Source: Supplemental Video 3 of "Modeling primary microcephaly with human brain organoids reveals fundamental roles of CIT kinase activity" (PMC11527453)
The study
The authors compare human forebrain organoids with normal CIT, a kinase that acts in cytokinesis, and organoids carrying kinase-inactive (KI) or frameshift variants. The organoids contain neural rosettes: neural progenitors arranged around a central lumen, with their apical side facing the lumen.

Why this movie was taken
It is part of the live imaging of progenitor division. The label reads CIT +/KI, Day 35: day 35 of differentiation, from cells with one KI copy, used as the unaffected control for organoids with two KI copies. One panel shows a rosette. Lifeact-GFP (green) marks actin and H2B-mCherry (red) marks nuclei and chromosomes. Spinning-disk confocal, organoid in Matrigel in a thin imaging compartment. The printed clock runs from 00:00 to 07:55, read as hours:minutes; the paper gives 5 to 10 min intervals over 8 to 16 h for these recordings. No scale bar is visible.

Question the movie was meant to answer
In a control rosette, where do progenitors divide, how long does division take, and is it completed?

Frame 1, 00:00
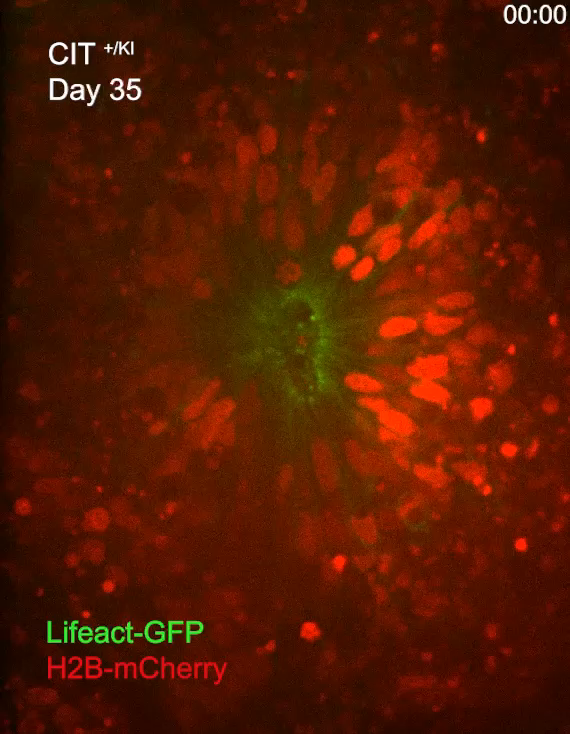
The rosette is a small neuroepithelium, a rough in vitro counterpart of the ventricular zone. Its progenitors anchor apical endfeet around a shared lumen, where Lifeact-GFP marks an actin-rich rim, probably the junctional belts and cortex that hold the endfeet together. Faint actin-lined processes run outward between the nuclei.

In neuroepithelia generally, nuclei migrate with the cell cycle: S phase occurs away from the lumen, G2 nuclei move apically, and cells round up and divide at the apical surface before daughter nuclei move back out. A contractile actomyosin ring then cleaves the cell, and citron kinase helps stabilise the midbody until abscission. This recording asks whether one normal CIT copy supports timely, complete division at the lumen.

At this moment the progenitors look mostly interphase. Their H2B-mCherry nuclei are smooth ovals aligned radially and set back from the actin rim, leaving a nucleus-poor apical zone. One rounder, dim nucleus sits close to the lumen's edge and may be approaching mitosis, but I see no clear metaphase plate or separating chromosome sets. H2B brightness varies, probably through expression and depth, so some cells will be easier to follow. Small, compact bright bodies around the periphery are probably condensed nuclei of dying cells, common in organoids.

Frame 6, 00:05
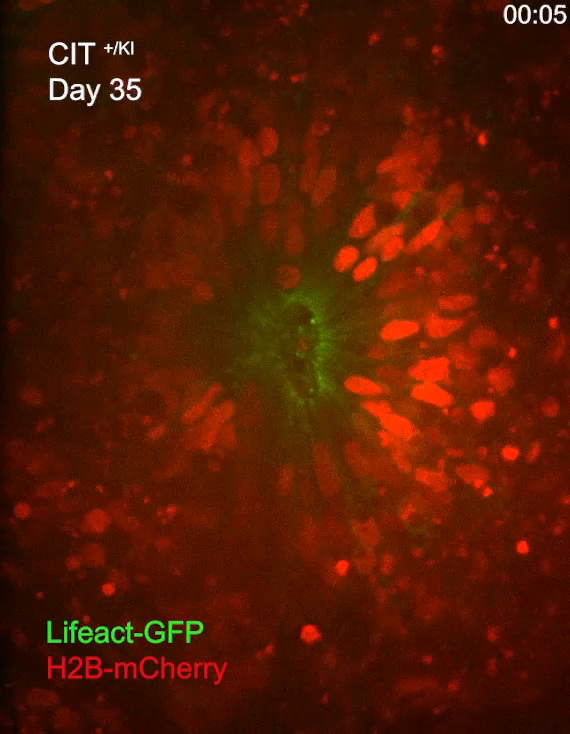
The rosette's progenitors stay in interphase over these five minutes. Their H2B-mCherry nuclei keep the same shapes, radial alignment and neighbours, and most of the slight displacement is shared by the whole tissue, so it does not reflect nuclear migration. That fits the slow pace of interkinetic movement, which in other neuroepithelia generally takes tens of minutes to hours to carry a nucleus to the apical surface.

The round nucleus beside the lumen remains the best candidate for the next division. It looks slightly more compact and perhaps a little closer to the Lifeact-GFP-rich rim, as expected for late G2 or prophase, but the change is small and a shift in focal plane could produce it. Its chromatin has not formed a plate, so mitotic entry is unproven. The apical actin rim persists around the lumen, so the endfeet probably remain joined, and no cleavage furrow is visible yet.

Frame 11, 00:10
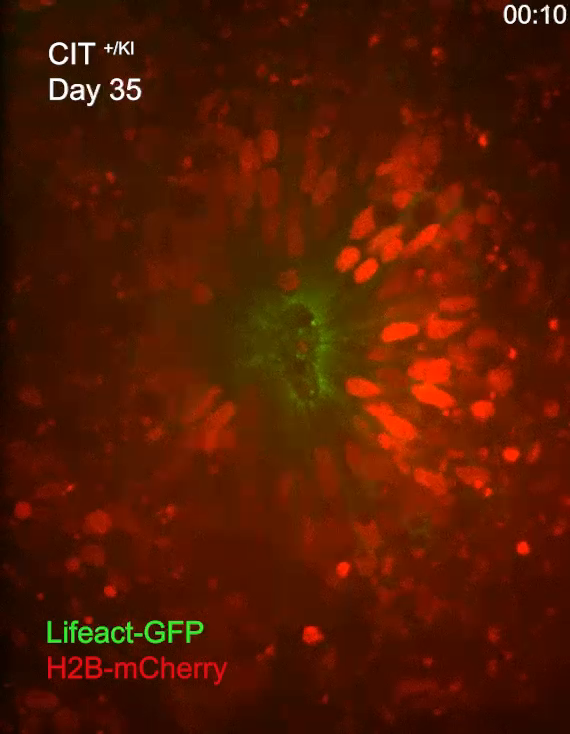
The progenitors are still in interphase, and none visibly divides in this interval. The bright H2B-mCherry nuclei beside the lumen keep their elongated shapes and spacing, and their slight shift is again shared by the tissue, so I detect no interkinetic migration over the first ten minutes.

The round nucleus at the lumen's edge looks slightly smaller and less smooth in outline. Early chromosome condensation could do this, but the nucleus is dim and the change is within what focus and image noise can produce. It has still formed no metaphase plate, so I would not start timing a division from it.

The Lifeact-GFP-rich rim keeps its form, consistent with endfeet staying joined. A faint H2B-positive body persists inside the lumen in both frames. It is probably shed cell material, though it could be a nucleus from just above or below this plane. Whether division is completed cannot yet be judged.

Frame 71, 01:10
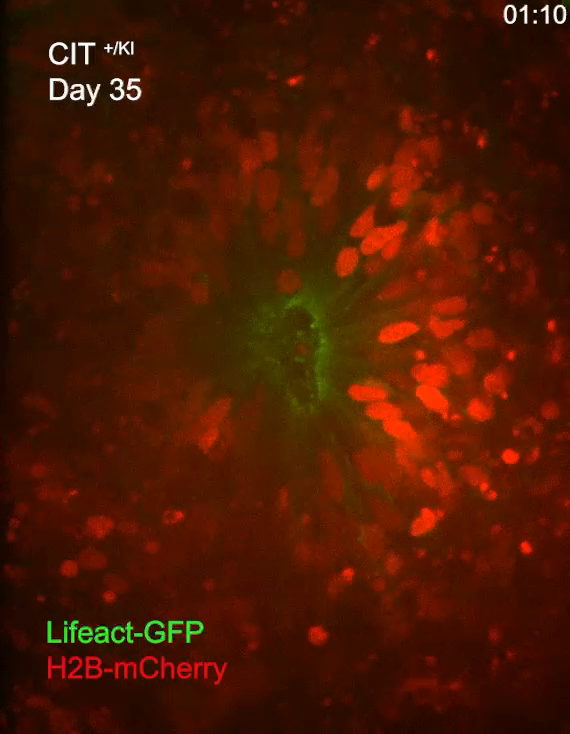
Over this hour the progenitors remain in interphase, and I see no completed or even started division at the lumen. The round nucleus beside the Lifeact-GFP-rich rim still has its shape and position, with no condensation. The earlier suggestion that it was near prophase now looks wrong; it may be an apically placed interphase nucleus.

The nuclei shift individually but modestly. One of a bright pair near the lumen dims and ends slightly more basal, probably drifting out of plane, while its partner stays put. Below them, an elongated H2B-mCherry mass resolves into two nuclei along the radial axis. Without a plate or condensed chromosome sets, these are probably overlapping neighbours sliding apart, not daughters.

Far from the lumen, a bright, irregular H2B-positive body appears from about 00:50, near a patch of Lifeact-GFP. It could be a dying or motile cell entering the plane; it is not recognisably mitotic. The apical actin rim persists throughout.

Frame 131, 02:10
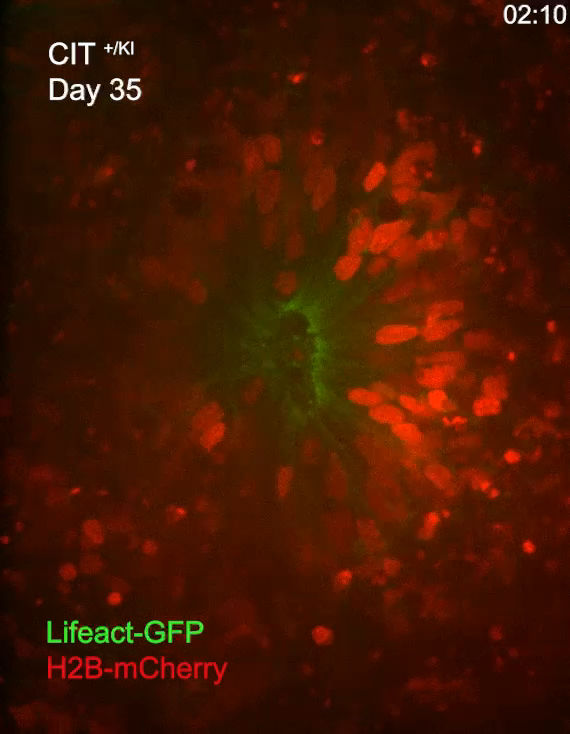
A progenitor facing the bright flank across the lumen is most likely entering mitosis near the apical surface, the first here. At 01:10-01:15 its dim nucleus is still long and points toward the lumen. By 01:25 it is a broad disc close to the rim, and a rounded cell body low in Lifeact-GFP gradually shows around it. At 01:55 the disc gives way to a narrow H2B-mCherry bar, about half the disc's width and area and brighter against its surroundings, which persists at 02:10. Chromosomes condensing and aligning into a metaphase plate seen edge-on would explain this better than an interphase nucleus tilting, because the cell rounds as the chromatin narrows. No chromosome separation is visible yet.

In the bright group nearest the lumen, a nucleus behind its leading neighbour creeps apically until the two touch, closing the gap by roughly a quarter of a nuclear length. That fits interkinetic migration, although passive crowding could also produce it. The round nucleus at the rim changes texture but not size, so it is probably still in interphase. Farther out, irregular H2B fragments beside a shrinking bright nucleus probably come from a dying cell.

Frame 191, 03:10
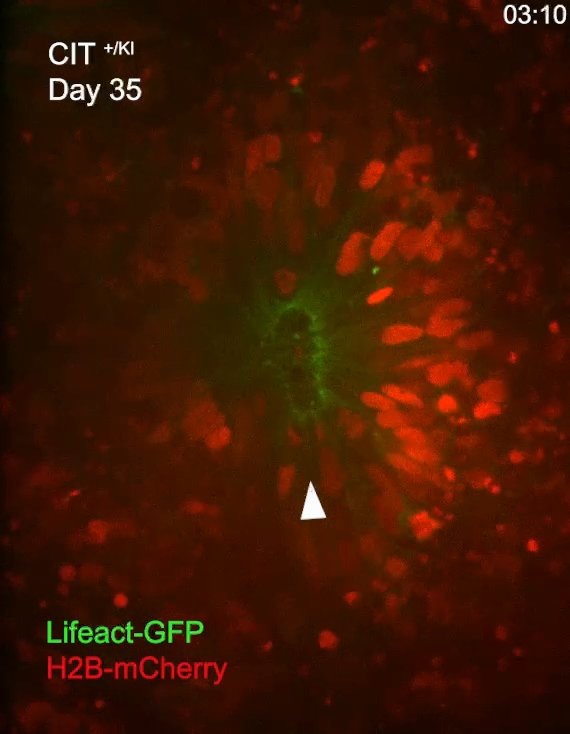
Two progenitors separate their chromosomes near the lumen. In the cell across from the bright flank, the H2B-mCherry plate holds until 02:20-02:25, opens into a ring-like profile at 02:30 and becomes two unequal bodies at 02:35. At 02:45-02:50 two parallel bars lie about two-thirds of a plate length apart, so anaphase began about 35-40 minutes after the plate appeared. The bars then move basally and blur.

The cell the authors mark with an arrowhead approaches the rim by 02:15 with compact, irregular chromatin, forms a narrow plate at 02:45 and has two sister sets by 02:55. The sets draw apart to nearly a plate length by 03:00-03:05. They lie side by side along the apical surface, so the cleavage plane should run roughly apical to basal and leave both daughters near the lumen. A faint Lifeact-GFP rise between them at 03:05-03:10 fits an ingressing cortex, but no midbody is resolved, so abscission cannot be judged.

On the bright flank, a compact bar emerges from 02:50 and soon outshines its neighbours. It could be a condensed dying nucleus or one entering the plane; a Lifeact-GFP spot near it at 03:05-03:10 has no clear identity.

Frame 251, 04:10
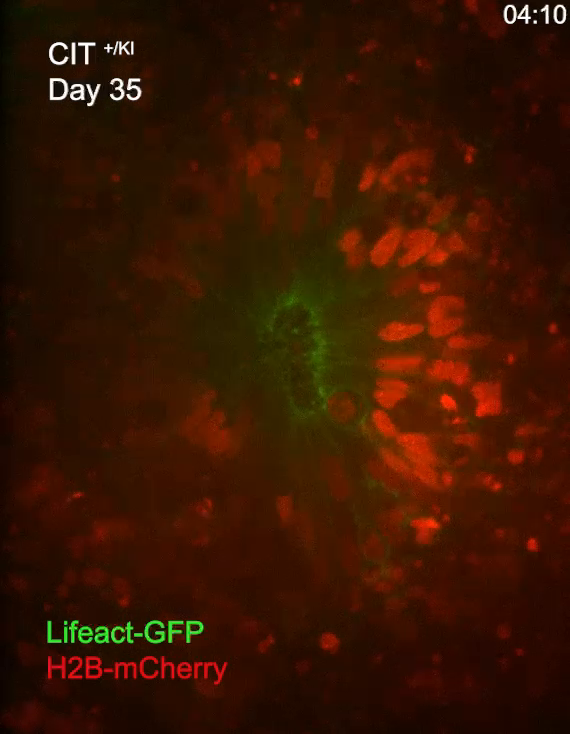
A third progenitor passes through prometaphase into metaphase against the lower flank of the lumen. By 03:20 a Lifeact-GFP arc from the apical rim encloses a rounded cell, and its H2B-mCherry is clumped until 03:30. By 03:35-03:40 the chromosomes form a narrow plate well inside the cortex. In other cells, cortical actomyosin and osmotic swelling drive such rounding, making room for the spindle. The plate then tilts repeatedly, broad at 03:45, narrow again at 03:55, and at 04:05-04:10 a disc with a paler centre, probably the plate seen along the spindle axis. Plate orientation also varies before anaphase in other human organoid progenitors (PMC5110243). After about 35 minutes I see no chromosome separation or furrow.

The sister sets of the arrowed cell stay distinct until 03:15, with the faint Lifeact-GFP band still between them. By 03:20 both have moved basally by about a third of a plate length, and they broaden and fade by 03:30. Telophase nuclei decondensing and leaving the apical surface would do this, though focus may contribute. Abscission remains unseen.

The round nucleus above the lumen becomes lobed and halves in area by 03:30, then fades; it may be condensing or leaving the plane. The compact bar on the bright flank also disappears.

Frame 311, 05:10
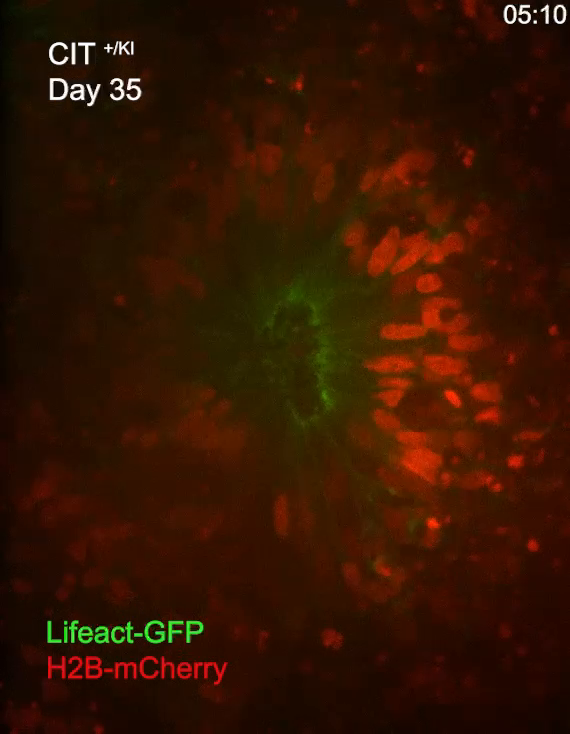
The rounded progenitor against the lumen has probably left metaphase, most likely dividing along the viewing axis, but its division is not demonstrated. Its H2B-mCherry disc shrinks to a crescent at 04:15 and is gone at 04:20, while a smaller round Lifeact-GFP outline remains beside the rim until about 04:25. Sister sets moving above and below the plane would empty the cell in this way, about 40 minutes after the plate formed. From 04:35 a dim nucleus appears slightly basal to that position, broadens, and by 05:10 has moved away from the rim by roughly half its length. It is probably a daughter reforming its nucleus and returning basally, though it could be an undivided cell or a neighbour crossing the plane. I see no paired sets, furrow or midbody.

A nucleus midway along the bright flank comes closer to the apical rim by roughly a quarter of its length, and its leading end tapers while its upper neighbour holds position. This fits interkinetic migration, probably actively driven, though crowding remains possible and the rim itself shifts slightly outward. Farther basally, a blocky H2B mass resolves into two nuclei without visible condensation, probably overlapping neighbours. The apical actin rim persists.

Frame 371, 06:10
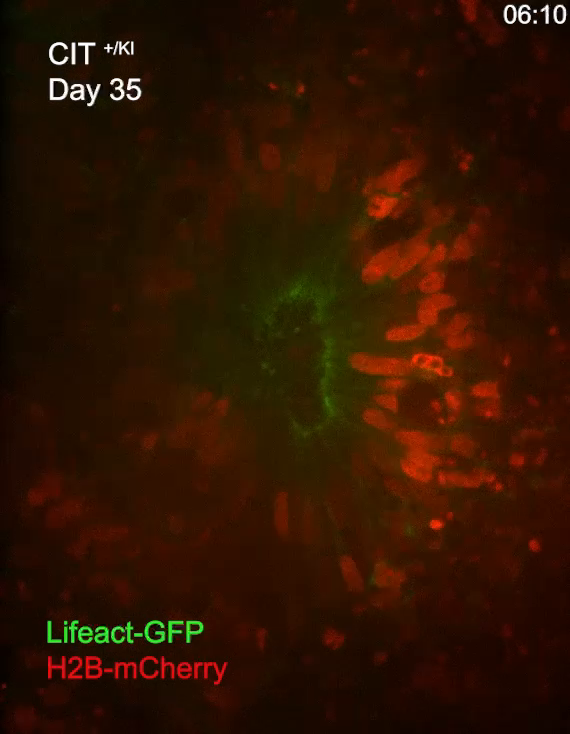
A neural progenitor in the bright flank is probably dying. Its smooth nucleus, just basal to the migrating one, becomes compact by 05:20. It opens into an H2B-mCherry-rich ring by 05:40 and becomes a chain of bright-rimmed rings by 06:00-06:10. Chromatin gathered at the nuclear edge and then breaking up suggests apoptosis, as described in other cells, though vacuoles could also indent it. It forms no plate or paired chromosome sets, and mitosis is not expected this far from the lumen. Inside the rounded dark gap nearby, a compact body brightens from about 05:30 and small fragments join it by 05:40, while the oval nucleus at the gap's edge stays whole. These are probably remnants of another dying cell. Organoid stress or imaging light could contribute; nothing here links the deaths to CIT.

The migrating nucleus closes its distance to the Lifeact-GFP rim by about a third of its length, partly by advancing and partly because the rim shifts outward, so the interkinetic reading is only modestly strengthened. Across the lumen, a dim round nucleus becomes visible by 05:40 and dims again by 06:10, without condensing. Completed division is still undemonstrated.

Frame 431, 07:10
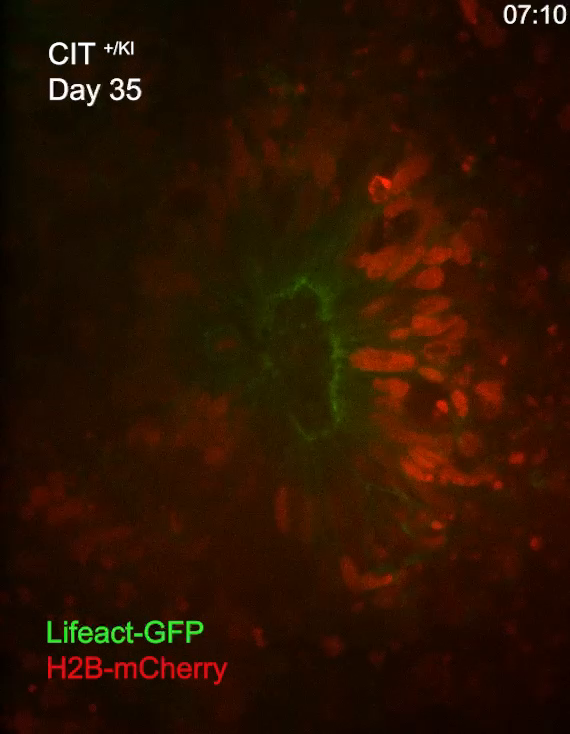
A fourth progenitor, across the lumen from the bright flank, forms what is most likely a metaphase plate. Its dim round nucleus narrows at 06:20 into a short, brighter H2B-mCherry bar, and a rounded Lifeact-GFP outline encloses it by about 06:25. The bar swings by roughly 60 degrees between 06:25 and 06:35 and has swung back by 06:50, as a plate carried by a rotating spindle would. It then holds its angle through 07:10, about 50 minutes after it appeared, with no separated chromosomes or furrow.

A second neural progenitor is probably dying on the upper bright flank. Its nucleus already has a small cavity at 06:10. The H2B-mCherry signal withdraws to the periphery by 06:50, forms a complete ring by 06:55-07:00, then shrinks within ten minutes to a smaller ring thickened on one side. Slow margination followed by rapid collapse fits early apoptosis, though a large vacuole could also hollow the nucleus. The earlier chain of rings shortens to two by 06:20 and dims by 06:40, either breaking down or leaving the plane.

The migrating nucleus, its tip already blunt, edges forward until about 06:40 and then stops with uncondensed chromatin. It may be waiting in G2.

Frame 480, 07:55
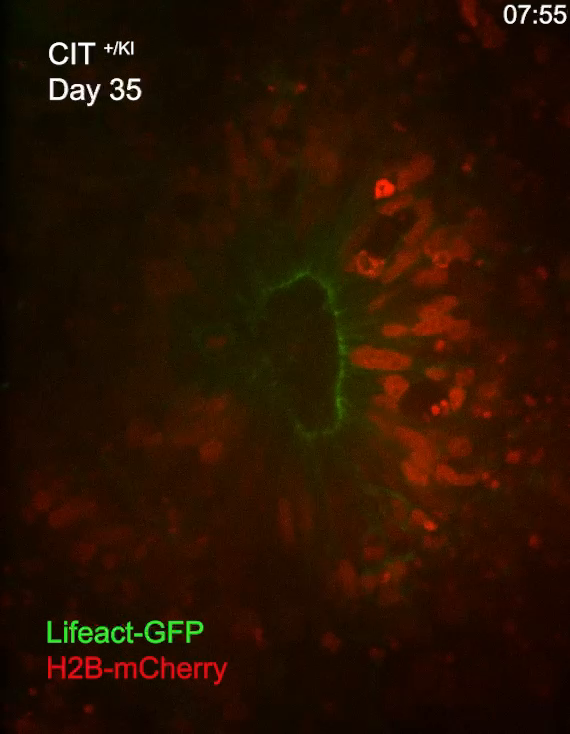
The rounded progenitor across the lumen is still in metaphase when the recording ends. Its H2B-mCherry bar stays narrow and single through 07:55, about 95 minutes after it formed, with no anaphase or furrow. That is much longer than the roughly 40 minutes from plate or condensed chromatin to separation in the two earlier anaphases, so this cell is probably delayed. Light damage, unattached chromosomes or ordinary variation could hold it; the movie reports none of these directly.

Nuclear collapse now looks like a repeated sequence in the bright flank, which strengthens the apoptosis reading. The hollow nucleus on the upper flank compacts into a small, intensely H2B-mCherry-rich body by about 07:40. Just basal to the migrating nucleus, a faint ring shrinks by 07:30 and gives way to a bright dot by 07:40. Two more nuclei below the upper dark gap become rings by 07:40-07:55, while the gap itself widens, perhaps a swelling vacuole or space left by lost cells. Clustering in the brightest cells makes light damage plausible, but deeper cells are harder to see.

The migrating nucleus remains stalled and uncondensed. The apical rim becomes smoother and the lumen slightly wider, through relaxation, fluid pressure or focus.

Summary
The rosette works as a small neuroepithelium. Its progenitors anchor apical endfeet at an actin-rich rim around the lumen, and their radially aligned nuclei mostly lie farther out. In other neuroepithelia, G2 nuclei move to the apical surface, where cells round up and divide.

Four progenitors near the lumen show mitotic features. One facing the bright flank rounded from about 01:20, formed a plate at 01:55 and had separated its chromosomes by 02:35-02:50. The arrowed cell approached the rim by 02:15, showed a narrow plate at 02:45 and two sister sets at 02:55, which drew apart and then moved basally by 03:20. A third rounded by 03:20, held a tilting plate from 03:35 to about 04:10, then lost its chromatin from the plane; a dim nucleus appeared beside that site at 04:35 and moved basally. A fourth formed a plate at 06:20 and kept it to the end.

From 05:20, several bright-flank nuclei became rings or fragments, and some collapsed into compact bodies, probably through apoptosis. One nucleus there advanced apically and stalled without condensing. The Lifeact-GFP rim persisted while the lumen widened.

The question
Where: beside the lumen. Two anaphases and two further metaphases all lay in the apical zone, the fourth cell about two plate lengths from the visible rim. In the two anaphases the sister sets lay side by side along the apical surface.

How long: partly answered, at 5-minute sampling. Plate or condensed chromatin to separation took about 35-40 minutes in the first cell and about 40 in the arrowed one, and the third left metaphase after a similar time. The fourth stayed in metaphase for at least 95 minutes. Whole mitosis was not timed.

Completed: not shown. Chromosome segregation succeeded in two cells, and in the arrowed one a faint Lifeact-GFP band appeared between the sister sets at 03:05-03:15, consistent with furrowing. No midbody or abscission was resolved. In other human cells, citron kinase organises the midbody and is not needed for furrow ingression (PMC4821246), so the step most relevant to CIT lies beyond what this plane shows. The single nucleus after the third mitosis is also no proof: a cell in the companion CIT KI/KI recording likewise goes from plate to disc to one visible nucleus.

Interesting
1. The fourth cell's plate swung by about 60 degrees and back, then held for over an hour without anaphase, while earlier cells needed about 40 minutes. Light damage or unattached chromosomes could delay it; I am confident of the delay and unsure of its cause. A kinetochore or Mad2 reporter, with lower light doses and recording until exit, would test this.

2. Bright-flank nuclei hollowed into rings before some collapsed, taking roughly 90 minutes in the clearest case (06:10-07:40). This could be apoptosis with chromatin margination, perhaps caused by light or high reporter expression; I am fairly confident of damage, less of apoptosis. A live caspase-3/7 reporter, with unimaged organoids stained for cleaved caspase-3 and p53, would test this.

3. The migrating nucleus stopped advancing near the rim at about 06:40 and stayed uncondensed for 75 minutes, as the rim moved outward toward it. It could be waiting in G2 or arrested by damage, and lumen swelling or focal drift could explain the moving rim; my confidence is low. A FUCCI or PCNA reporter, γH2AX staining afterwards and full z-stacks would distinguish them.

